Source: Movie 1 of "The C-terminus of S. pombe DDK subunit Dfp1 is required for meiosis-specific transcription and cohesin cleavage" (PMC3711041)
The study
The authors ask what the C-terminus of Dfp1, the regulatory subunit of the Hsk1 (Cdc7) kinase, does in Schizosaccharomyces pombe meiosis, using a truncation mutant, dfp1-r35, alongside rec12Δ, rec8Δ and double mutants.

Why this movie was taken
It is primary data for the chromosome segregation assay, probably the wild-type reference. h- and h+ cells were mated in ME medium and filmed live on an agarose pad at 25°C. The diploids are heterozygous for a lacO array at lys1, next to centromere I, so LacI-GFP (yellow) marks one of the two chromosome I homologues as a focus. Yellow GFP is overlaid on transmitted light (grey); the paper's imaging used projections of nine z sections, 0.5 µm apart. Single panel; printed clock 8 min to 3 h 20 min, 25 frames, about 8 min apart. Scale bar 10 µm.

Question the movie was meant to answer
Where does the tagged chromosome go during meiosis, and what is formed at the end?

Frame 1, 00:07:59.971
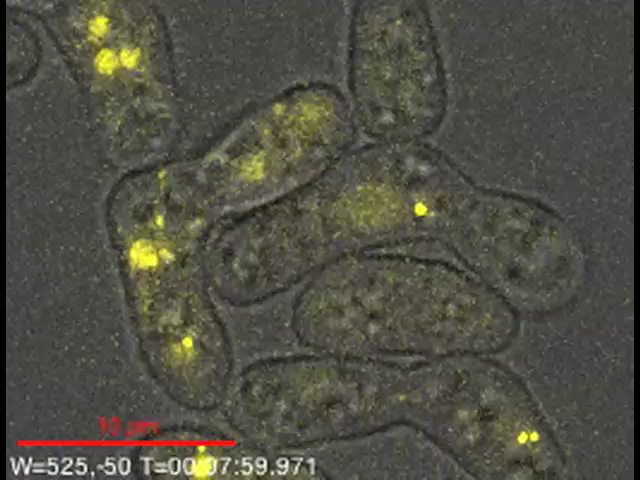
These are fission yeast zygotes, bent where two starved cells of opposite mating type fused, and they are at different stages of meiosis. LacI-GFP bound to lacO beside centromere I marks only one homologue, so its two sister chromatids can be followed. Normally, linked homologues part at meiosis I while Rec8 cohesin holds sister centromeres together, sending both sisters to one pole. Meiosis II then separates them, and the four nuclei are packaged into spores, two carrying the tag. Hsk1-Dfp1 kinase helps start DNA replication and, from other work, supports meiotic recombination. The assay asks whether sisters stay together at meiosis I and part at meiosis II.

The central zygote holds one compact focus at the edge of a diffuse haze, probably unbound LacI-GFP in the nucleus. Its sister centromeres are therefore unresolved, which fits a stage before or during meiosis I, though one frame cannot decide. In the lower zygote, two foci lie close together in one arm, probably sisters that have just come apart but remain on the same side. The left zygote carries four LacI-GFP patches, two in each arm, and the cytoplasm of its upper arm is hazier than that of its neighbours. Nuclear proteins leak transiently at anaphase II (PMC4735346), so it may be finishing meiosis II, although clumps or autofluorescence are not excluded. A shorter cell wedged between the central and lower zygotes has no nuclear LacI-GFP and is probably unmated. No spore walls are evident.

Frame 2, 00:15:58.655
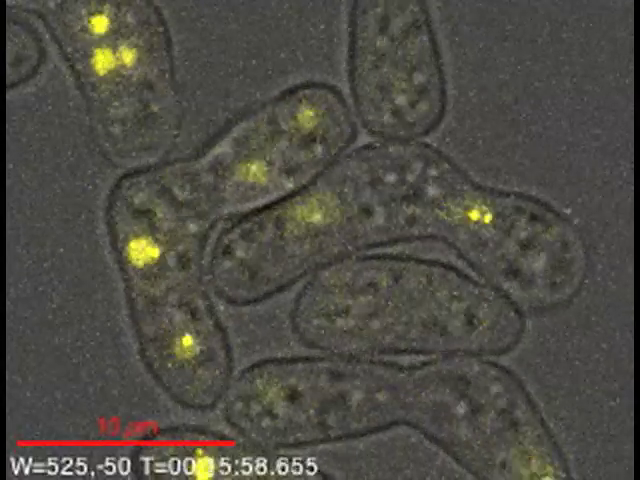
The central zygote has passed through anaphase I, and both sister copies of the tagged centromere have gone to the same pole. Its nuclear LacI-GFP haze is now split in two: one patch with no focus lies in one arm, and a fainter patch with a close pair of foci lies about 8 µm away in the other. This is reductional segregation, with the untagged homologue presumably in the focus-free nucleus. The lone focus beside the haze earlier was therefore probably already in anaphase I. From other work, separase cuts Rec8 along the arms while Sgo1-PP2A protects it at centromeres. The sisters, about 0.6 µm apart, are resolved but not yet segregated, perhaps because the array lies just outside the protected region.

The lower zygote looks slightly ahead: its two LacI-GFP hazes move from about 10 to 13 µm apart, consistent with continued spindle elongation, although its tagged focus is not in view. In the left zygote, all four patches are now compact, two focus-free in the upper arm and two with a focus in the lower arm, while its cytoplasm clears toward the level of its neighbours. That fits nuclei taking LacI-GFP back after the end of meiosis II.

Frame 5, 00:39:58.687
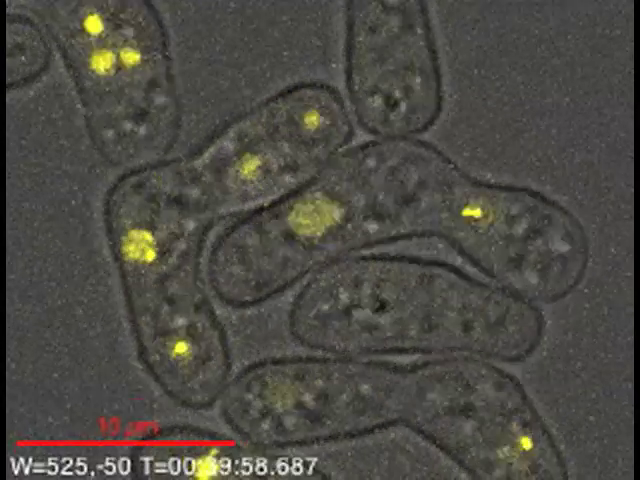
The two nuclei of the central zygote finish separating and then relax back, marking the end of anaphase I and the start of the short interval before meiosis II. By 24 min, the tagged and focus-free nuclei are almost 12 µm apart, near the arm ends. By 40 min they are about 7 µm apart again, consistent with spindle disassembly releasing them.

The tagged sisters remain together throughout. Their pair merges into one focus, so their earlier separation was reversible, perhaps from spindle pull on stretchy pericentromeric chromatin, or the foci may simply overlap in projection. Residual centromeric Rec8 probably holds them. At 40 min the focus is a bar about 1 µm long, possibly sisters coming under meiosis II tension, but one frame cannot show this.

The focus-free nucleus becomes rounder and brighter with LacI-GFP, perhaps through continued import, since nuclear transport is known to persist through meiosis I (PMC4735346). The lower zygote also keeps a single focus and its nuclei draw together slightly. The left zygote is past both divisions: it keeps two focus-free nuclei in the upper arm and two in the lower arm, about 5 µm apart, each with one focus, the larger one now clearly carrying it at its edge. Its cytoplasm is no hazier than its neighbours', so these nuclei hold their LacI-GFP.

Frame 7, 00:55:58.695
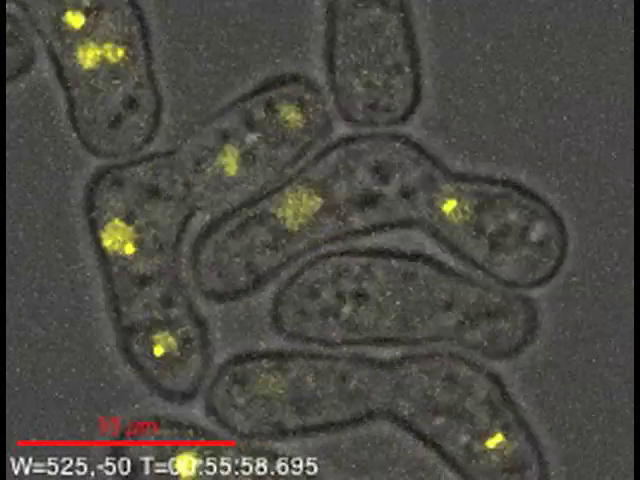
The left zygote stays in its post-meiotic state. Its four nuclear LacI-GFP patches persist: two without foci in the upper arm, and two about 5 µm apart in the lower arm, each with one focus. That is the expected outcome, sisters kept together at meiosis I and parted at meiosis II. The lower tagged nucleus gains a little haze around its focus, perhaps through continued import after the leakage known at anaphase II. No spore walls are evident.

The other two zygotes remain between divisions, with nuclear spacing nearly unchanged. In the central one, the bar shrinks to a single focus, then lengthens slightly, which weakens my tension reading. In the lower one, the sisters resolve about 0.5 µm apart, then form a 1 µm bar. They may be fluctuating under early meiosis II spindle forces, but have not segregated.

The cell between the central and lower zygotes lengthens from about 10.5 µm at the start to 12.4 µm, extending at one end. It shows no LacI-GFP focus, and pheromone makes unmated fission yeast elongate from a single tip (PMC3797800), so this is probably a mating projection.

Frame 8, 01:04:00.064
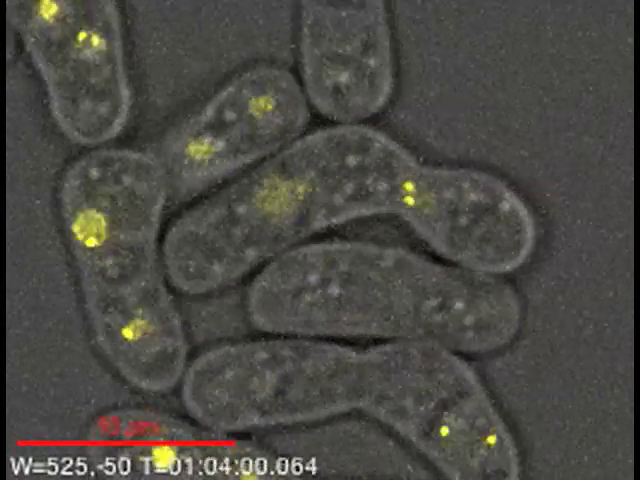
The lower zygote has entered anaphase II: its tagged sister centromeres have finally parted. The bar, about 1 µm long 8 min ago, is now two separate compact foci about 2.2 µm apart in the same arm, well beyond earlier fluctuations. APC/C-activated separase has probably cut the remaining centromeric Rec8, letting the spindle pull the sisters apart. The untagged nucleus's faint haze has almost vanished, and little surrounds the foci, which fits the transient protein leakage known at this stage.

The central zygote lags. Its sisters are clearly resolved but only about 0.6 µm apart beside a weak nuclear haze, so they are probably still held together, under spindle tension or simply fluctuating.

The left zygote keeps its arrangement of two tagged and two untagged nuclei. A rim now seems to separate its arms, but the focal plane changed too, so my reading of all four as one zygote's products is less secure.

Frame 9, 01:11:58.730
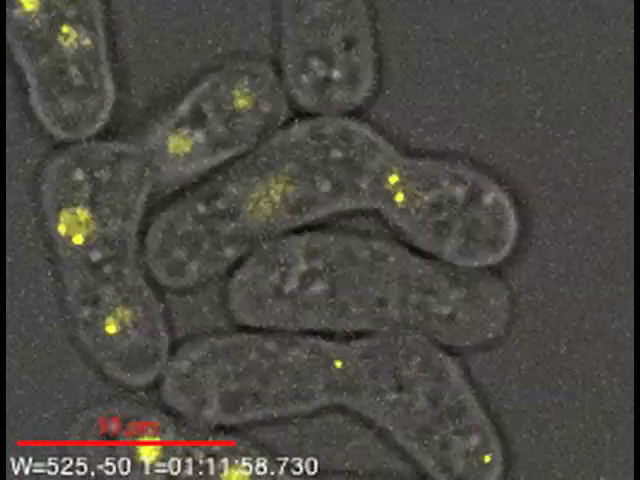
The lower zygote has driven its sister centromeres apart through anaphase II, so the tagged homologue's two chromatids are now committed to different nuclei. The foci go from 2.2 to about 8 µm apart in 8 min, an average near 0.7 µm/min, which probably reflects spindle elongation (anaphase B). One sister moves only slightly farther toward its arm tip, while the other travels about 5 µm past the zygote's bend. Each remains a compact point with almost no nuclear haze, and no untagged nucleus is discernible, consistent with continued LacI-GFP leakage.

The central zygote still holds its sisters. They widen from about 0.6 to 0.9 µm, within earlier fluctuations. The untagged nucleus's haze is weaker and looks more elongated, perhaps stretched by its own meiosis II spindle.

The left zygote keeps its four nuclei, each tagged one with a single focus. The upper tagged nucleus is mottled, as it has been before, so its brighter speck is not evidence of a second centromere copy.

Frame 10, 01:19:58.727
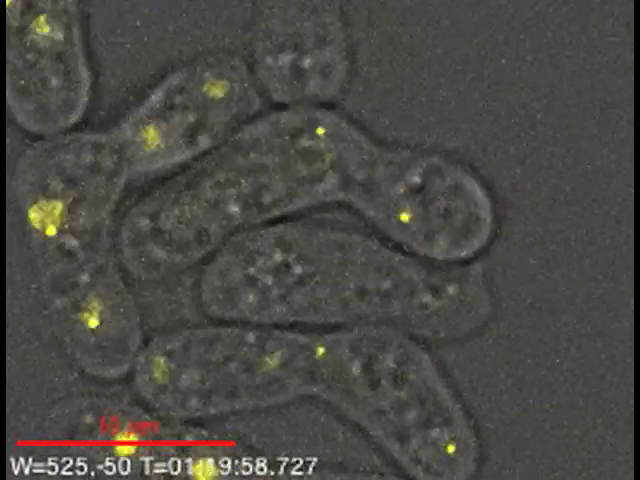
The central zygote has now gone through anaphase II. Its tagged sister centromeres, held within about 1 µm until now, lie 5.5 µm apart, having moved in opposite directions from their former position. Separase has probably removed the last centromeric Rec8. The untagged nucleus seems to divide in step: its single haze is replaced by two very faint patches about 6 µm apart, on either side of where it was. Both meiosis II spindles thus probably responded to one shared APC/C signal. The faintness fits LacI-GFP leakage, although the inner patch lies beside a sister focus and could belong to that nucleus.

The lower zygote is one step further on. Its foci stop separating (8 to 7.5 µm), so its spindle has probably finished elongating. Two focus-free nuclei reappear about 5 µm apart, consistent with renewed import and completing a set of two tagged and two untagged nuclei.

The left zygote, already past meiosis II, keeps most of its nuclear LacI-GFP, so the loss in the central zygote is unlikely to be only focus or bleaching. No spore walls are evident.

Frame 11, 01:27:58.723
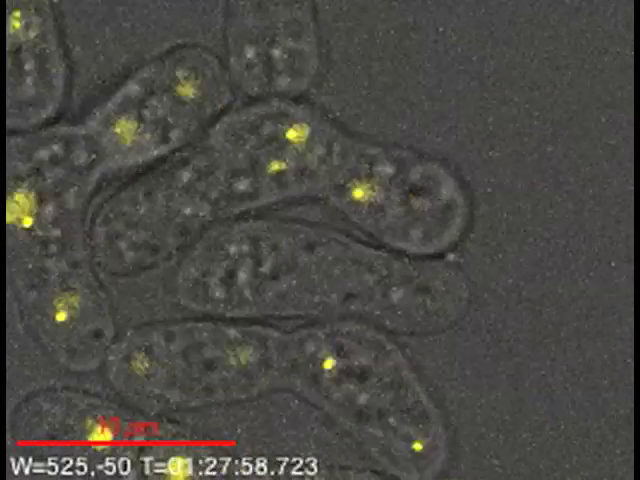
The central and lower zygotes are now leaving anaphase II: their sister nuclei stop separating and draw back, probably because the spindles have disassembled. In the central zygote, the tagged sisters go from 5.5 to about 3.9 µm apart, and LacI-GFP haze returns around both foci, consistent with nuclear import resuming as the nuclei reseal. The sisters are still in separate nuclei, so this is relaxation, not failed segregation.

In the lower zygote, the tagged sisters go from 7.5 to 5.6 µm apart, mostly because the inner one recoils into its arm. Its two untagged nuclei stay about 5 µm apart with weak haze.

The central zygote's untagged pair is less clear. One compact patch lies between the tagged nuclei, but the faint patch in the long arm is gone, so my claim that this nucleus divided in step is not yet confirmed. The fourth nucleus may be out of focus or still depleted of LacI-GFP.

The left zygote is unchanged, and no spore walls are evident.

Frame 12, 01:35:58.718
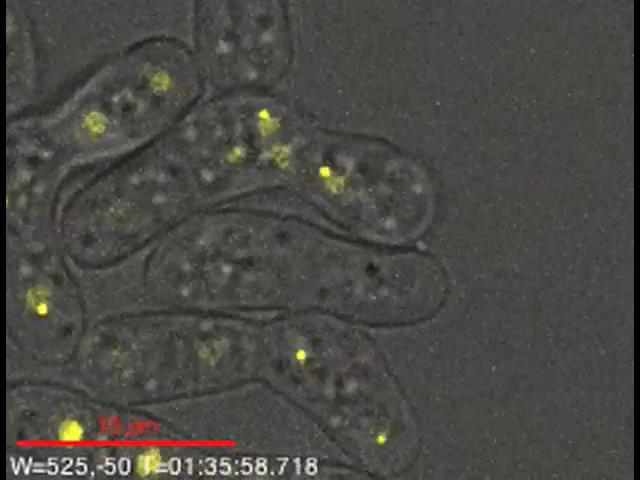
The central and lower zygotes have settled after anaphase II, and their sister nuclei now hold roughly fixed positions. In the central zygote the tagged sisters stay about 3.9 µm apart, each beside its own nuclear LacI-GFP haze, so the recoil has ended and the equational split has held.

The central zygote's untagged chromatin is easier to see but still hard to count. A new diffuse patch lies beside the earlier compact one between the tagged nuclei, and a very faint patch is visible again in the long arm. That makes three candidates for two untagged nuclei. The compact one may be a LacI-GFP clump, so division of the untagged nucleus is supported but not settled.

In the lower zygote the tagged sisters remain about 5.3 µm apart with almost no haze. One untagged nucleus is fainter and more diffuse, so nuclear import may be recovering unevenly, although focus could contribute.

The left zygote's visible nuclei are unchanged; its upper tagged nucleus has drifted out of view. No spore walls are evident.

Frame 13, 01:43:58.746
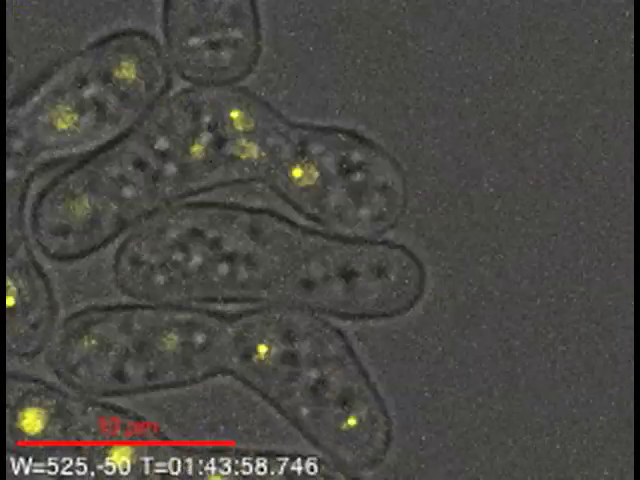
The central and lower zygotes are rebuilding their nuclei after anaphase II, with LacI-GFP import probably recovering as the envelopes reseal. The clearest sign is in the central zygote, where the very faint patch in the long arm is now a compact, rounded haze. It lies about 8 µm from the diffuse patch between the tagged nuclei. This strengthens the case that the untagged nucleus divided too. The third, smaller patch persists, however, so it could be a LacI-GFP clump or a nuclear fragment, and the count is still not settled.

In the lower zygote, the two untagged nuclei are more compact and now similar to each other, and a little haze appears beside the tagged foci. Recovery there lags behind the central zygote although its division came first, so LacI-GFP supply or focus may also differ.

The tagged sisters hold at about 3.9 and 5.3 µm, so the equational split is stable. The left zygote is drifting out of view. No spore walls are evident.

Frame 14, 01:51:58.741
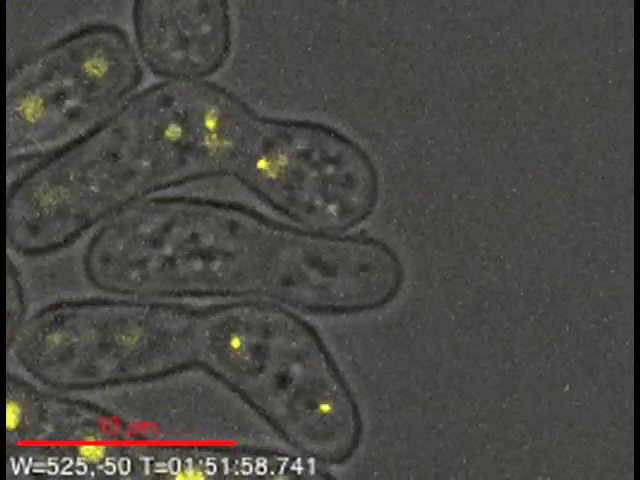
The central and lower zygotes remain in the quiet phase after meiosis II, when nuclei settle before spores can mature around them. The tagged sister centromeres stay in separate nuclei. In the central zygote they come slightly closer (3.9 to 3.1 µm), mainly because the inner focus shifts toward the neighbouring untagged patch. This is probably nuclear drift without a spindle holding them apart, although projection could contribute. The lower zygote's sisters hold at about 5.2 µm.

The central zygote's small third patch is now a smooth, round body that coincides with a refractile granule. That favours a cytoplasmic granule or clump over an extra nucleus, leaving the diffuse inner patch and the long-arm patch as the likely untagged pair.

In the lower zygote both untagged nuclei are fainter and more diffuse again, and haze beside the tagged foci is barely visible. The recovery I inferred there last time was therefore probably fluctuation or focus, not steady import. No spore walls are evident.

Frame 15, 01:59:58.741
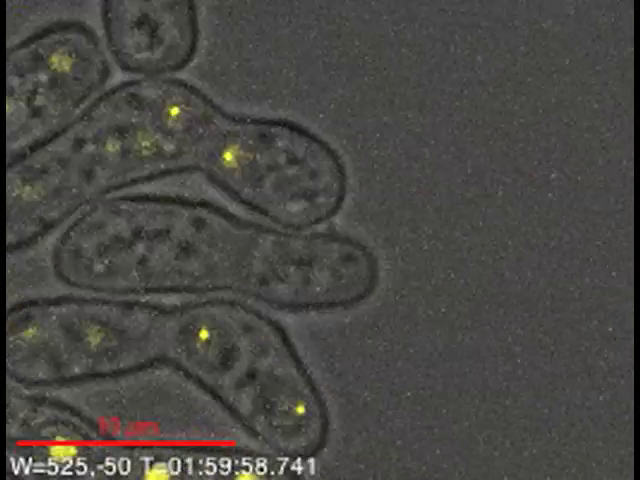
The central and lower zygotes are still in the settling phase after meiosis II, and the equational split holds. The tagged sisters stay in separate nuclei, about 3.2 µm apart in the central zygote and 5.6 µm in the lower one, within recent fluctuation.

The central zygote's untagged contents have changed arrangement. The diffuse patch that touched the inner tagged nucleus now lies almost 2 µm away toward the long arm, with the small body still beside it. If both kept their identities, they drifted together, perhaps carried by cytoplasmic movement. Alternatively, the earlier diffuse patch was haze around the tagged nucleus, and I have mislabelled the pair. The small body has also lost its sharp round outline, which may reflect focus, so my granule reading is weaker.

The lower zygote's untagged nuclei look slightly brighter again and lie about 3 µm apart, closer than just after anaphase II, probably through continued relaxation. No spore walls are evident.

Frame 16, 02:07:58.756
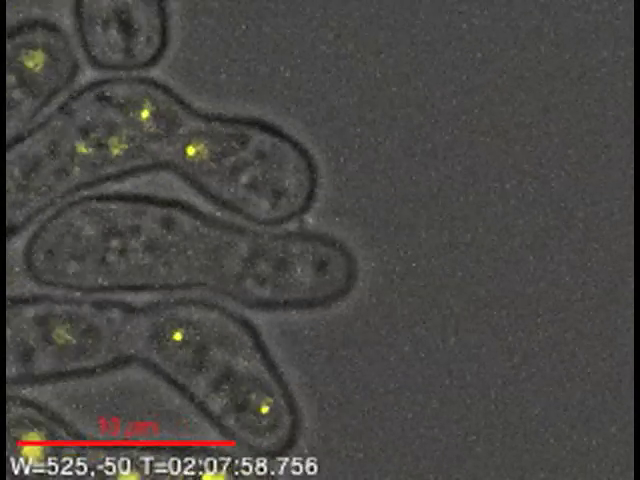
The central and lower zygotes are still in the quiet stage after meiosis II, and the tagged sisters remain in separate nuclei. In the central zygote they come slightly closer, 3.2 to 2.7 µm, because the outer nucleus drifts toward the inner one. In the lower zygote they are about 5.3 µm apart, within recent fluctuation.

The central zygote's two focus-free bodies between the tagged nuclei keep their places and spacing, about 1.6 µm, and both look brighter and more compact. The small body now resembles its diffuse neighbour, so it could be a nucleus regaining LacI-GFP rather than a granule. The long-arm patch has drifted out of view, so the untagged count cannot be settled here.

In the lower zygote, a little haze appears beside the outer tagged focus, perhaps renewed import, but similar haze faded before. One untagged nucleus stays weak; the other is no longer in view. No complete spore wall is evident, so packaging, if it has begun, is not yet resolvable.

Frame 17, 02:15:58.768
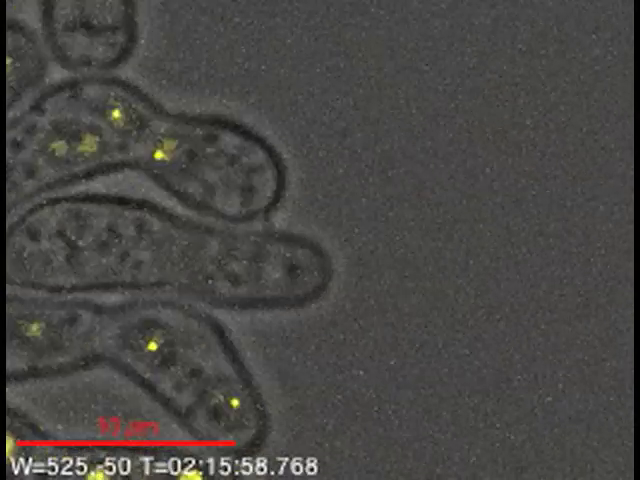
The central zygote's nuclei are regaining LacI-GFP together, which fits resealed envelopes and ongoing import after meiosis II. The haze beside the outer tagged focus is now a distinct patch, with the focus at its edge. That is a plausible place for a centromere, since in fission yeast centromeres often cluster under the spindle pole body at the nuclear envelope. The two focus-free bodies now look alike, broader and more even in brightness, about 1.4 µm apart. This favours both being untagged nuclei and weakens my granule reading, though the long-arm patch remains out of view and could be a competing candidate.

The tagged sisters stay about 2.7 µm apart there. In the lower zygote they come from about 5.2 to 4.6 µm, mostly because the inner nucleus drifts toward the outer one, and remain in separate nuclei.

Cytoplasm around the lower zygote's tagged foci looks faintly rounded, possibly early spore outlines, but texture or focus could explain it. No complete spore wall is evident.

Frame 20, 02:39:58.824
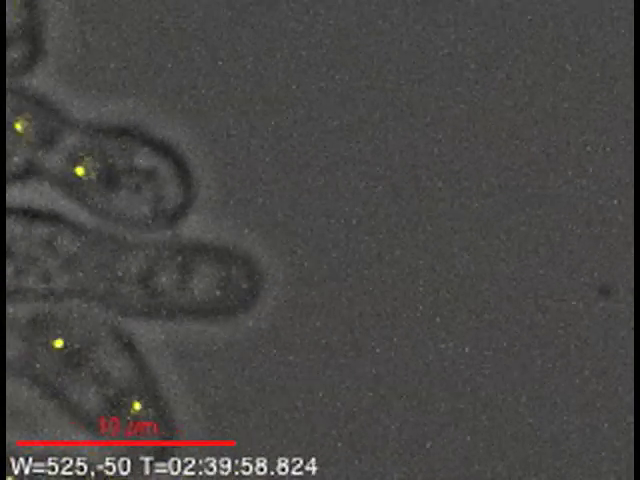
The central and lower zygotes remain in the post-meiotic phase, and the tagged sister centromeres stay in separate nuclei, one focus each. This is more than an hour after anaphase II, so the equational split looks final. In the central zygote the sisters drift apart from 2.7 to about 3.5 µm, mostly in the first 16 min, then hold. That is far slower than anaphase, so it is probably nuclear repositioning, perhaps as forespore membranes or cytoplasm rearrange around the nuclei. In the lower zygote they fluctuate between 4.6 and 5.0 µm without a trend.

The LacI-GFP haze beside the central zygote's outer focus persists for 16 min, then fades as the cells blur. Focal drift could explain that, so the steady import I proposed is not confirmed. The two focus-free bodies persist together at 2 h 24 min before drifting out of view, leaving the untagged count unresolved.

The lower zygote's faint rounded outlines have not sharpened into spore walls, so spore formation there remains unproven.

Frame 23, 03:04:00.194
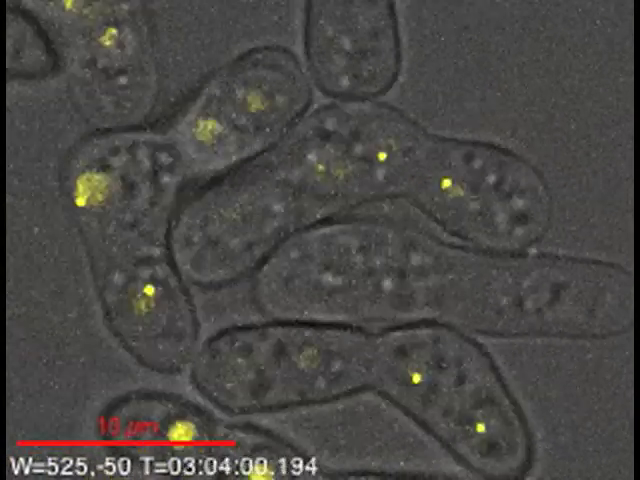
Nearly two hours after anaphase II, the nuclei are still at rest with their tagged sisters apart, and the first hints of spore packaging may be appearing. All three zygotes are in view again. The central zygote's sisters are about 3.2 µm apart, essentially unchanged. The lower zygote's draw slowly together, from about 4.6-5 to 3.7 µm, probably as its nuclei reposition.

The left zygote still has two tagged nuclei about 5 µm apart and two untagged ones in its other arm, supporting four products of one meiosis. Strong LacI-GFP haze, with each focus at its edge, suggests intact, importing nuclei. Curved contours now partly surround its lower tagged nucleus and its untagged pair, possibly forming spores, but vacuoles or sharper focus could explain them, and no mature wall is clear.

The central zygote shows very faint long-arm haze alongside both inner bodies, now only about 1 µm apart. I therefore withdraw my preference for those two as the untagged pair; they may be one nucleus with a clump.

The unlabelled cell beside it has grown from about 15 µm, when last fully in view, to about 18 µm as a straight tube from one end. It meets no partner, so it is probably a mating projection still growing while the zygotes rest.

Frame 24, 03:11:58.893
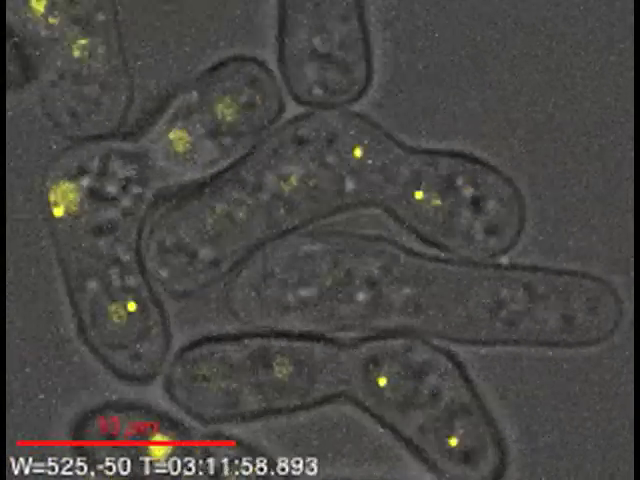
The meiotic products remain at rest, two hours after anaphase II, and the tagged sisters are still in separate nuclei. In the central zygote they are about 3.4 µm apart, as before. In the lower one they go from 3.7 back to about 4.3 µm, so the slow approach I described there was nuclear wandering, not a trend. A second, faint untagged nucleus shows beside the clearer one, restoring that zygote's two tagged and two untagged products.

In the central zygote, the two inner bodies now read as one irregular patch, with only a trace of haze in the long arm. This favours one untagged nucleus there, its partner probably in the long arm.

In the left zygote, all four nuclei persist, and the lower focus now sits at the side of a compact haze, probably from nuclear rotation. The contour around this nucleus is now a nearly closed oval, about 2.5 to 3 µm across, and a paler rounded zone surrounds the inner untagged nucleus. That strengthens the hint of spore packaging in this zygote, which finished meiosis first, although the outlines are thin and not yet refractile walls.

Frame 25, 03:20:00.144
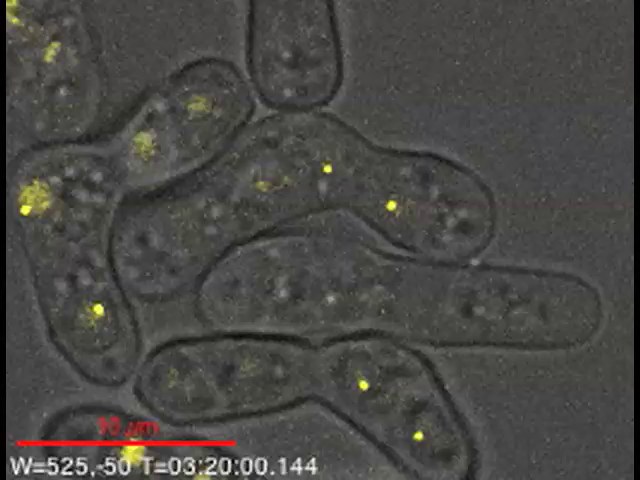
The zygotes end the movie with both meiotic divisions done and their nuclei at rest. The tagged sisters nearly keep their spacing in the central and left zygotes (about 3.4 and 5.6 µm). In the lower one they come from 4.3 to 3.4 µm, the closest since anaphase II. Both nuclei shift inward, and each keeps one focus, so this is probably more wandering, or early packing by forespore membranes.

The left zygote still shows four nuclei, two of them tagged, as does the lower one, though its untagged pair is faint. The central zygote's inner untagged patch is again uneven and its long-arm haze is barely detectable, so its fourth nucleus remains inferred.

The oval contour around the left zygote's lower tagged nucleus persists, now about 2.5 by 3 µm, so it is more likely an immature spore than a passing texture. A fainter outline may surround one untagged nucleus in the lower zygote. No mature wall is visible.

The tagged homologue's sisters thus stayed together through meiosis I in the central zygote, and separated at meiosis II in the central and lower ones. This fits wild type, but three zygotes cannot establish genotype. The unlabelled cell between them ends almost 19 µm long, still without a partner.

